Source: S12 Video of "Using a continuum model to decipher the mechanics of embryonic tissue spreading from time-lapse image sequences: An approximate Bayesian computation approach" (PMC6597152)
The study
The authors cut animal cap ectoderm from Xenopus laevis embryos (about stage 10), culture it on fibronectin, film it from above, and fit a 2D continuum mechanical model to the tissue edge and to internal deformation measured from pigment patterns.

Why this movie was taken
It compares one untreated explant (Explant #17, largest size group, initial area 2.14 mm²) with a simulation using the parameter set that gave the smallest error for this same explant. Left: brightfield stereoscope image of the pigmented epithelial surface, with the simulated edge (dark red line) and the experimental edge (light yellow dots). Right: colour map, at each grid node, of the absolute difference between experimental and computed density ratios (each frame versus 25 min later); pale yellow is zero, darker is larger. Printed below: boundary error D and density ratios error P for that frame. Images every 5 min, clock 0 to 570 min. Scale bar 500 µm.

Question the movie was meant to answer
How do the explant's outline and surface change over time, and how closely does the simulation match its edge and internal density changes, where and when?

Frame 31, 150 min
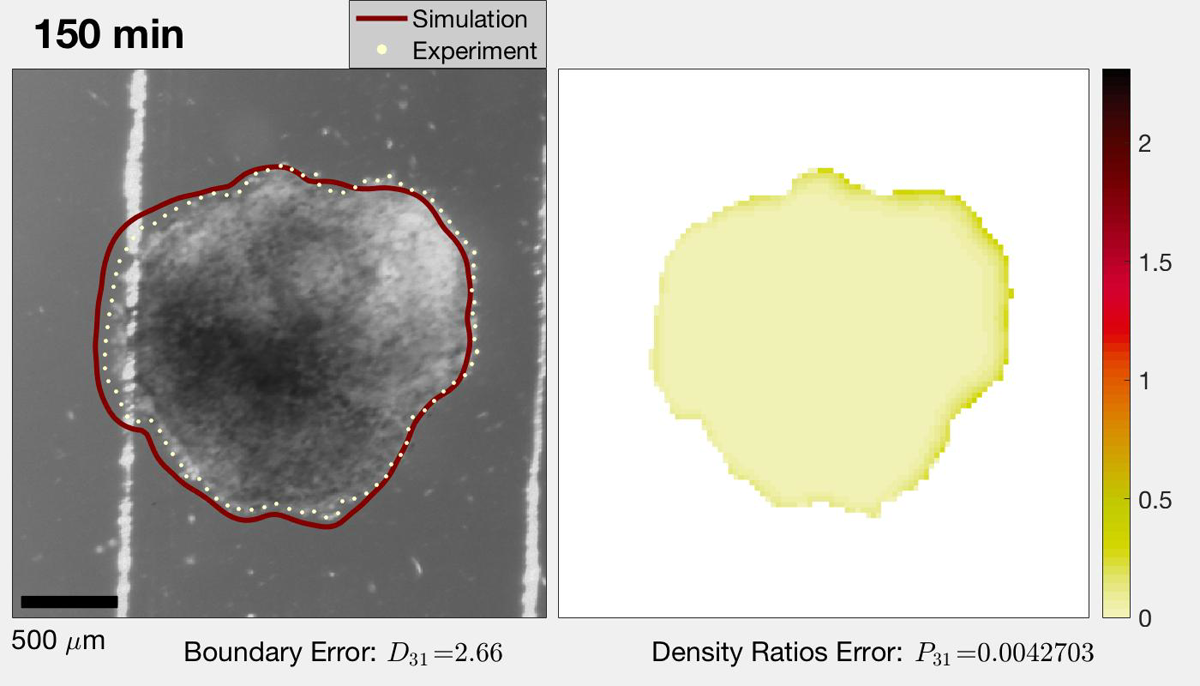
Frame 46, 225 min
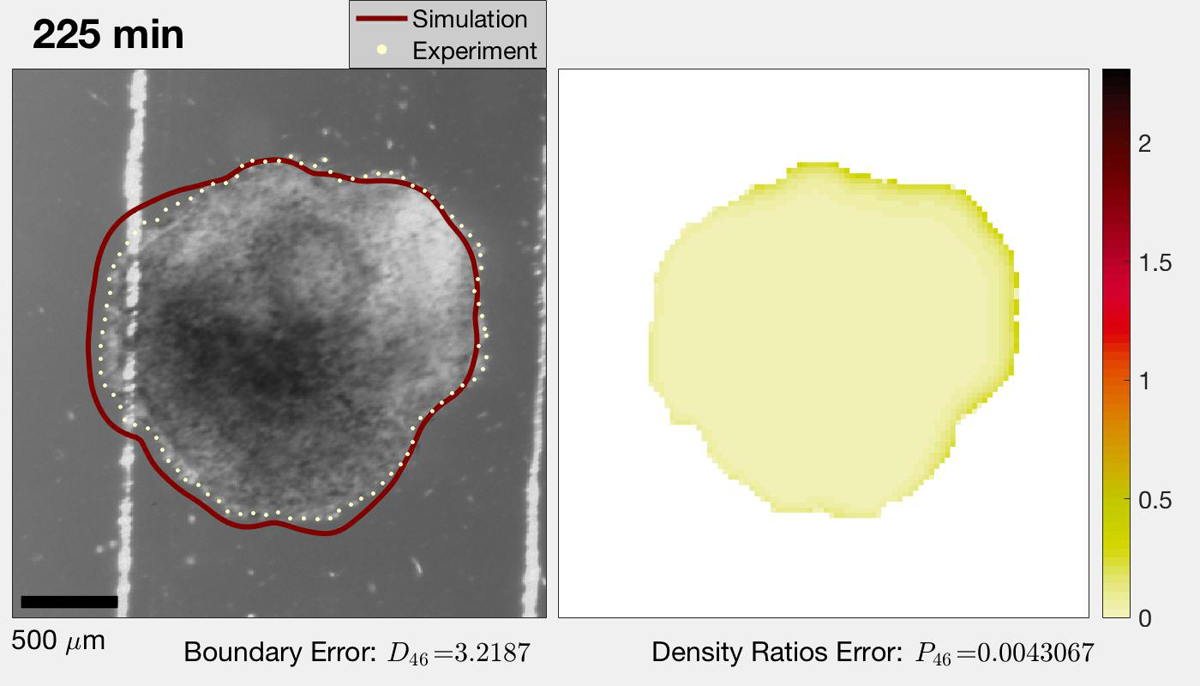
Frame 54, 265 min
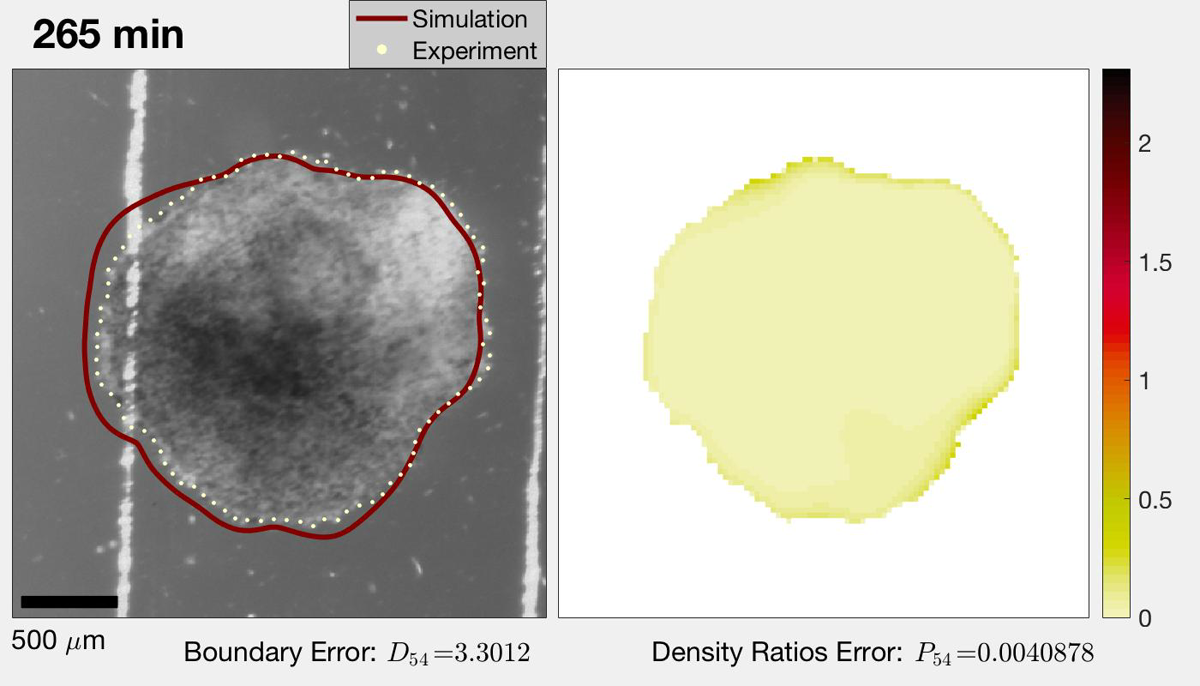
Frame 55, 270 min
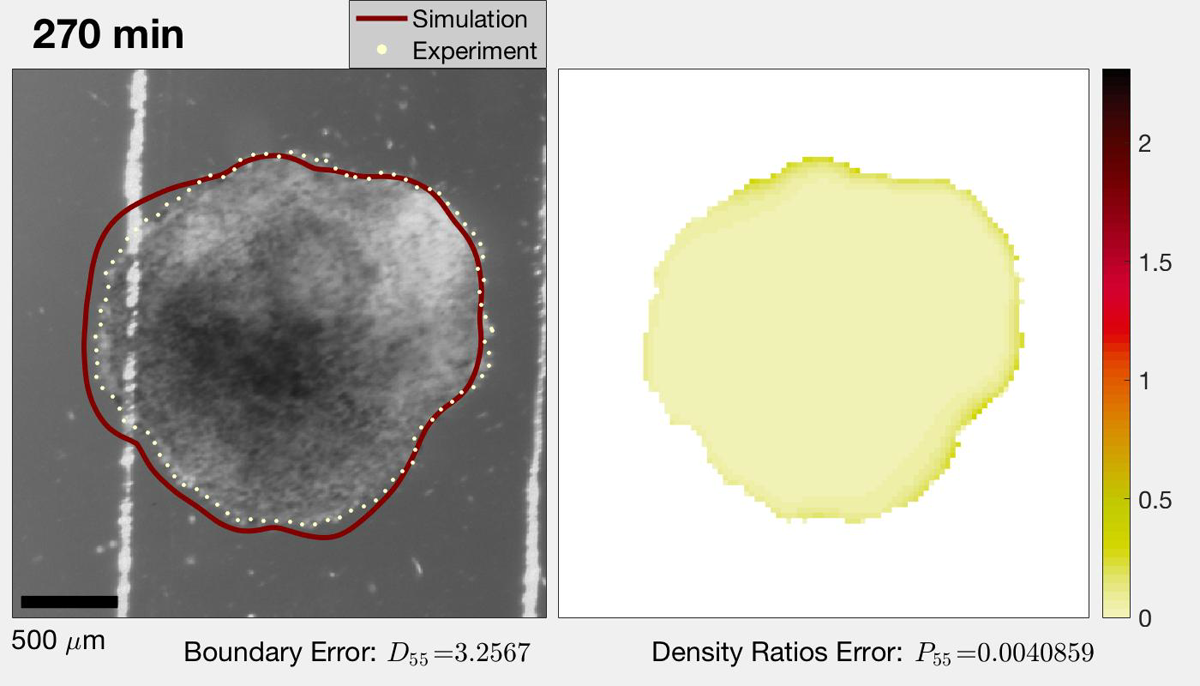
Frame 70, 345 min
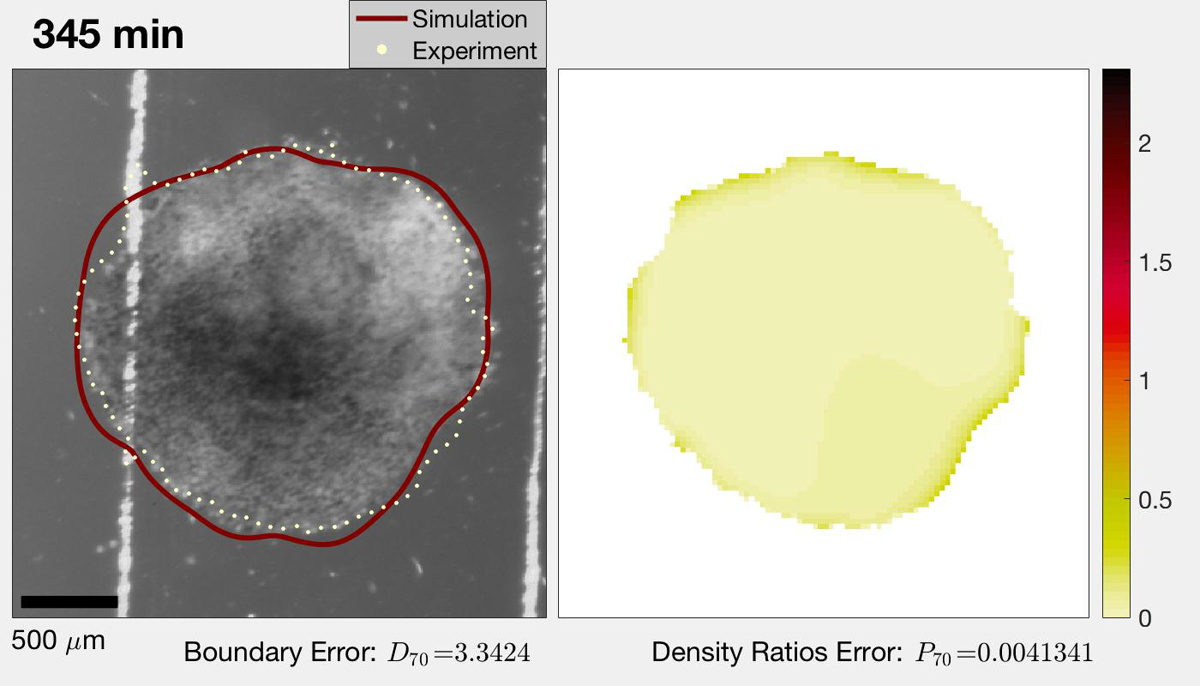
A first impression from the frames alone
A broad dark region resolves into a compact dark core with a narrow streak while the tissue around it expands. Seen: early pigment darkness covers a wide area reaching toward the dark flank. By about 435-570 min only a small, sharply dark core remains, with a narrow dark streak running from it along the edge of the round patch. Uniform stretching should enlarge and pale a dark patch rather than make it more compact. Inference: surrounding cells thin and dilute pigment while central cells stay thick, fold, or constrict apically and concentrate melanin (apical constriction is known to concentrate pigment in Xenopus superficial cells). Two-dimensional brightness cannot separate these.

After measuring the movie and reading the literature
Dark spot lags while surrounding frog tissue spreads
In one spreading sheet of frog embryo skin, a wide dark area is reduced to a small dark spot mainly because the tissue around it pales and mostly spreads more, while the spot's own tissue also grows (in 31 of 31 tracked windows) and does not contract in area.

First, what is missing: no test here separates pigment from shading, or shows thickness, folding, cell outlines or myosin. This is one explant; none of four others opened forms such a core.

The dark area does become compact. Area darker than 0.7 of background falls from 0.315 mm2 at 150 min to 0.044 mm2 at 570 min, and the overlay-free S1 video of the same explant shows the same change.

The first reader's puzzle, that stretching should enlarge a dark patch, disappears when tissue rather than a brightness contour is followed. Between 150 and 570 min the core's own material expands in 31 of 31 overlapping windows (median 1.36), less than the neighbour median of 1.60 in 25 of 31. Over the movie the core pales, from 0.455 to 0.618 of background, while tissue to the left and below rises from about 0.5 to background level. Surroundings leave the dark class; the core does not shrink. Synthetic expansion was recovered equally in core and neighbours. The listed refuting condition is half met: core area grows, but mostly less than its neighbours.

The streak is different. Its tracked tissue was not a dark line at frame 1 but became one by 305 min. It lengthens in 24 of 24 windows and grows in area in all 24. Why it appears is unresolved.

I had read core and streak as narrowing across the rim of the expanding pale patch. Denser sampling went against this: only 11 of 31 core windows and 11 of 24 streak windows narrow, and other sides of the patch lack the pattern. Stretch along the lower and left rim remains, its cause untested.

Active constriction as area loss is therefore not supported (0 of 55 windows). Unequal thinning is plausible but unmeasured. Illumination is a serious rival: light was from the side or at grazing angle, so flattening could brighten a shaded flank and leave a dip dark. Paling follows expansion only weakly here (Spearman 0.36) and not in general (-0.18 to 0.24 elsewhere).

The paper shows this change in S3D and coarse strain of apparently this explant in Fig 1E and S1 Video, without resolving or, in the passages read, mentioning the core. Unequal ectoderm expansion is already known (PMC4865533). What is new is a small tracked detail in one explant.

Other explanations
(1) Grazing-light relief: Methods state side or grazing illumination; upper right bright and lower left dark at f1. Flattening would remove shade from the flank; a dip or groove would stay dark, and could make the late streak. Not excluded, 0.45 as substantial contributor. Against it as sole cause: tile brightness rank is kept in material coordinates (0.73 f31->f115), and strain is measured from texture displacement.
(2) Active apical constriction as area loss: 0 of 31 core and 0 of 24 streak windows shrink; core pales. Weak contraction resisting stretch in some places, where one axis is <1 (11 of 31), is not excluded; 0.08.
(3) Thick or folded deep tissue holding the core back: no depth data; 0.3, may coexist.
(4) Initial pigment pattern with little mechanical role: core darkest at f1, weak paling-expansion correlation; 0.3 as main cause.
(5) Tracking, display or lighting-step artefact: controls pass and image area measures are normalised; 0.05 for the core's compaction, higher for small strain differences because closure error and placement spread are appreciable.

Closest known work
Nearest opened: PMC6597152 (passages), same explant with coarse strain maps; left as new is only the tracked fate of the dark core. PMC4865533 (passages): Xenopus ectoderm thins by radial intercalation, superficial cells go cuboidal to squamous, and dorsal and ventral regions expand differently; same kind of unequal expansion, but in its own assays and without a dark pigment core. PMC9340557 (passages; none on pigment returned): apical constriction in the neural plate, unlike a core whose area grows. Title and opening only: PMC12448316 and PMC3839891 (induced apical constriction in ectoderm), PMC6994656 (aggregates re-forming epithelium).

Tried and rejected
Core area loss: 0 of 31 windows. My own first reading, that core and streak narrow by 5-11% across the rim, rested on single windows and a sector median; 31 and 24 placements show it in only 11 and 11, so it is withdrawn as a general statement. Also against the rim idea: up, right and down-right sides of the patch lack the collar pattern, and one of two S1/main fits gives patch expansion as low as 1.51 from f61.
Dark-core tracking bias: rejected by synthetic expansion. Frame repeats or lighting step: rejected.
Darker tissue expanding less as a rule: dark 5% against interior, f1->f115, 1.40/1.79 here, 1.81/2.39 in #14, 1.86/2.16 in #8, 2.28/2.39 in Test C, but 2.45/2.30 in Test D (lower in 4 of 5 explants, slight in Test C; from f31 #8 is 1.76/1.74, so 3 of 5). Paling against expansion: 0.36 here, 0.06, 0.24, 0.10, -0.18 elsewhere: no general relation. Core f31->f115 estimates run 1.04-2.31 by placement. Shading was not separated from pigment.

